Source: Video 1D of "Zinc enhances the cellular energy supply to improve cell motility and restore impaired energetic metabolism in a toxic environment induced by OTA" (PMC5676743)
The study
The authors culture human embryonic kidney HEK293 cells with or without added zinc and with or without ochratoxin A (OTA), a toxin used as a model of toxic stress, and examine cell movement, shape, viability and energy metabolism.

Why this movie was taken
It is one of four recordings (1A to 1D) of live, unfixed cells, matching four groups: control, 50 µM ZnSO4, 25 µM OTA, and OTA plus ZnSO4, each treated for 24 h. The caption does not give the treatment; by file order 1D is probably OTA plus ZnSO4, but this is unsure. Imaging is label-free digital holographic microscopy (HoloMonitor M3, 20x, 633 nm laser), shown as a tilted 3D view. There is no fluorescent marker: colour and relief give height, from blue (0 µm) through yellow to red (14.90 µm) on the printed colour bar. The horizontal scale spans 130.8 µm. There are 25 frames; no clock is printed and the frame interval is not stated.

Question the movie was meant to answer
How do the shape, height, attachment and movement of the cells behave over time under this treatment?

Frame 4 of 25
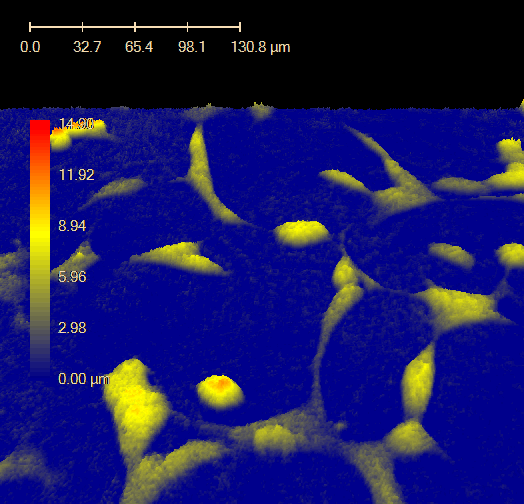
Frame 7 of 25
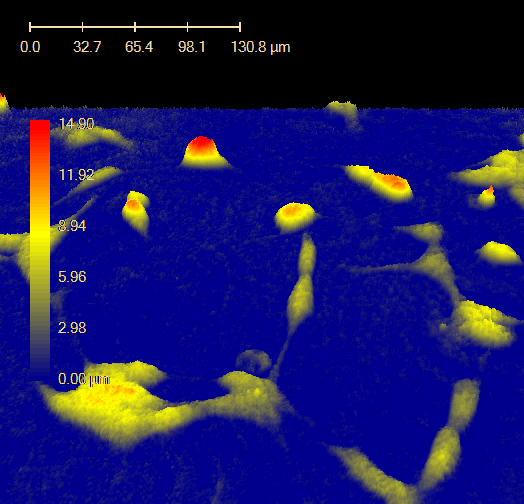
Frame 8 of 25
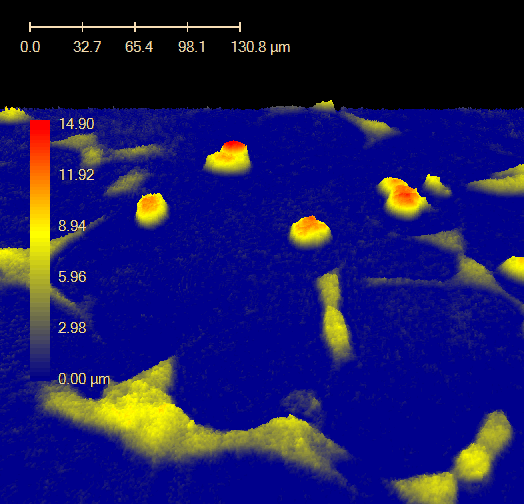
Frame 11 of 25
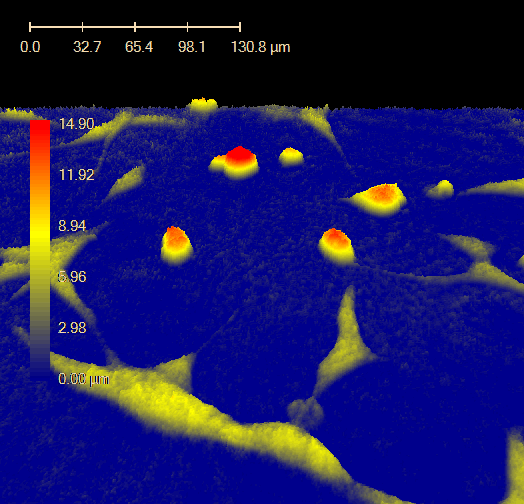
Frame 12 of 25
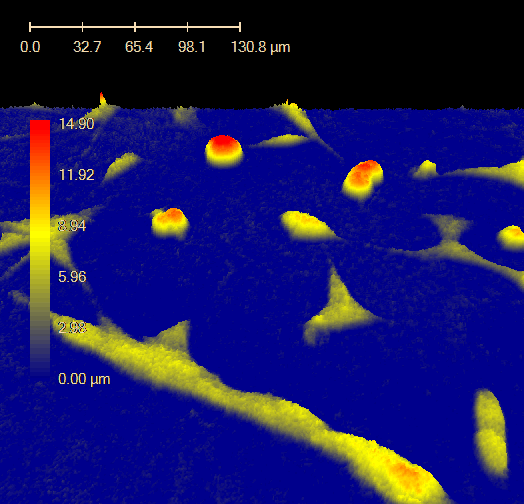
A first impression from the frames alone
Early divisions act as an internal clock, and later rounding far outlasts it. Seen: the dome beside the cluster is fully round at frame 4, a pair at frame 5 and respread by frames 6-7. The far-end cell is round at 5, a pair at 6 and spread at 7. After frame 7 no sequence of round, pair and spread is completed, although many more cells round. Several stay domes for about 10 frames or more: the central pair from 13 to 25, the bean-shaped pair from 7 to 25. Inference: late rounding is not ordinary mitosis. It is either mitotic arrest or interphase rounding from stress. Ochratoxin A has been linked to disturbed mitosis in kidney cells in other work, but the treatment of this movie is not confirmed. The notes treat each dome separately; the switch in duration around frame 7 is the population-level point.

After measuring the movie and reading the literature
Poisoned kidney cells round up and stay round
In one toxin-treated field two human kidney cells round up, split and flatten within about three hours early on, whereas later cells round for many hours without clearly dividing, which fits ordinary toxin-induced rounding better than cells stuck in division, although no test for division was possible.

The test that would decide the cause, a chromatin or death marker, does not exist for this movie, so mechanism is inference throughout.

Two cells early in this field divide in the ordinary way. One is a dome at frame 4, a pair at 5 and flat by 6-7; the other follows a frame later. The paper's plots have hourly points over 24 hours, so a frame is about an hour (inferred). The late frames match the OTA+Zn panel of Fig. 1A, with 13 landmarks fitting within 3.3 um, which identifies the treatment.

Later rounding is real and longer. Compact domes rise from 0-3 in frames 1-6 to 6-9 in frames 15-25, and tall cell area from at most 8% to 24-36%. Of four domes followed closely, two stay round without a break: the bean-shaped body from 8 to 25 and the former forked cell from 13 to 25.

The other two count against a switch at frame 7. Both began rounding at 4-6, alongside the divisions, and both later elongated or re-spread. Median height rises between frames 6 and 7 in four of four movies, control included (permutation p = 0.008), though the zinc movie's tall fraction does not step then. A shared disturbance or recalibration is possible. Two early divisions and hourly frames make the absence of later ones weak evidence; mitosis often takes 20-40 minutes.

What separates treatments is the aftermath. The two fields without OTA return toward their starting height; the two with OTA end at 9.1 and 7.2 um. The OTA+Zn field freezes: frame-to-frame correlation climbs from 0.62 to 0.94, less so in OTA, and not significantly in control or zinc.

The simplest reading is toxic rounding of interphase or dying cells (about 65%). Several results cut against it: two of four domes never re-spread; volume per field area roughly doubles while area stays level, which plain rounding would not do; and the control also holds a tall dome for many frames. Mitotic arrest, linked to micromolar OTA in work cited in a check, stays open for single domes (about 20% as main cause).

The source already says OTA turns flat cells into rounded, blebbing ones, and holography of ricin and abrin shows rounding, thickening and fewer divisions. What is left is a comparison resting on two divisions and four domes in one field, plus a shared step that needs the raw holograms and time stamps.

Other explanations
1. Mitotic arrest or failed division by OTA as the main cause - about 20%. For: 2 of 4 followed domes stay round without a break, one two-lobed for 18 frames; mitotic arrest in HEK293 at micromolar OTA is cited in PMC7017252. Against: 2 of 4 elongate or re-spread; non-round cells thicken and the field freezes. The deciding test (chromatin marker) cannot be run.
2. Plate-wide disturbance, refocus or recalibration near f7 - about 50% as a contributor to the step, below 10% as the whole. For: median height rises in 4 of 4 movies; in 1A volume rises 0.79 to 1.01 with area 0.165 to 0.177. Against: tall fraction steps in only 3 of 4; C and Zn recover while OTA movies continue; background shows no consistent rise.
3. Sampling chance for 'no later divisions': not excluded; 2 early events only, hourly frames, one field.
4. Changing frame interval: disfavoured by hourly points in Fig. 1E/G; no clock is printed.
5. Repeated frames causing the freeze: 0 of 25 identical.

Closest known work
PMC5676743 (source, opened): nearest. Same movie; reports OTA rounding and blebbing. Left over: the comparison with two early divisions, the freezing, and the shared f7 step; none shown as a new mechanism.
PMC6468687 (opened): nearest independent. Toxin-treated HeLa/Vero cells become rounder and thicker within hours in digital holography, with fewer divisions; different toxin and cells.
PMC7017252 (opened): OTA G1/G2 arrest in kidney lines at nM doses; cites Rached 2006 and Czakai 2011 for mitotic arrest at micromolar doses (neither read; the search in a check did not return Rached 2006).
PMC5389036 (opened): 20 uM OTA for 24 h in HEK293 lowers cell-cycle proteins; no dome tracking in passages read.
PMC6838936 (opened): normal mitosis about 20-40 min, 5-20 min sampling advised.

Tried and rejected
Repeated-frame check: none. Search by eye for a completed late division in 1D: none seen, but the left dome's two-lobed then spread sequence (f10-15) is ambiguous. In 1C the round pair at f11 is two already separate elongated cells at f9-10; another 1C dome (f7-9, elongated f10, with a second round body near it at f11) may be a later division and was not resolved. Dome counts in 1A and 1B as controls: too noisy in clusters, so height distributions were used. Clean f7 switch: rejected. Mitotic arrest as the general cause: disfavoured by 2 of 4 domes, not excluded.

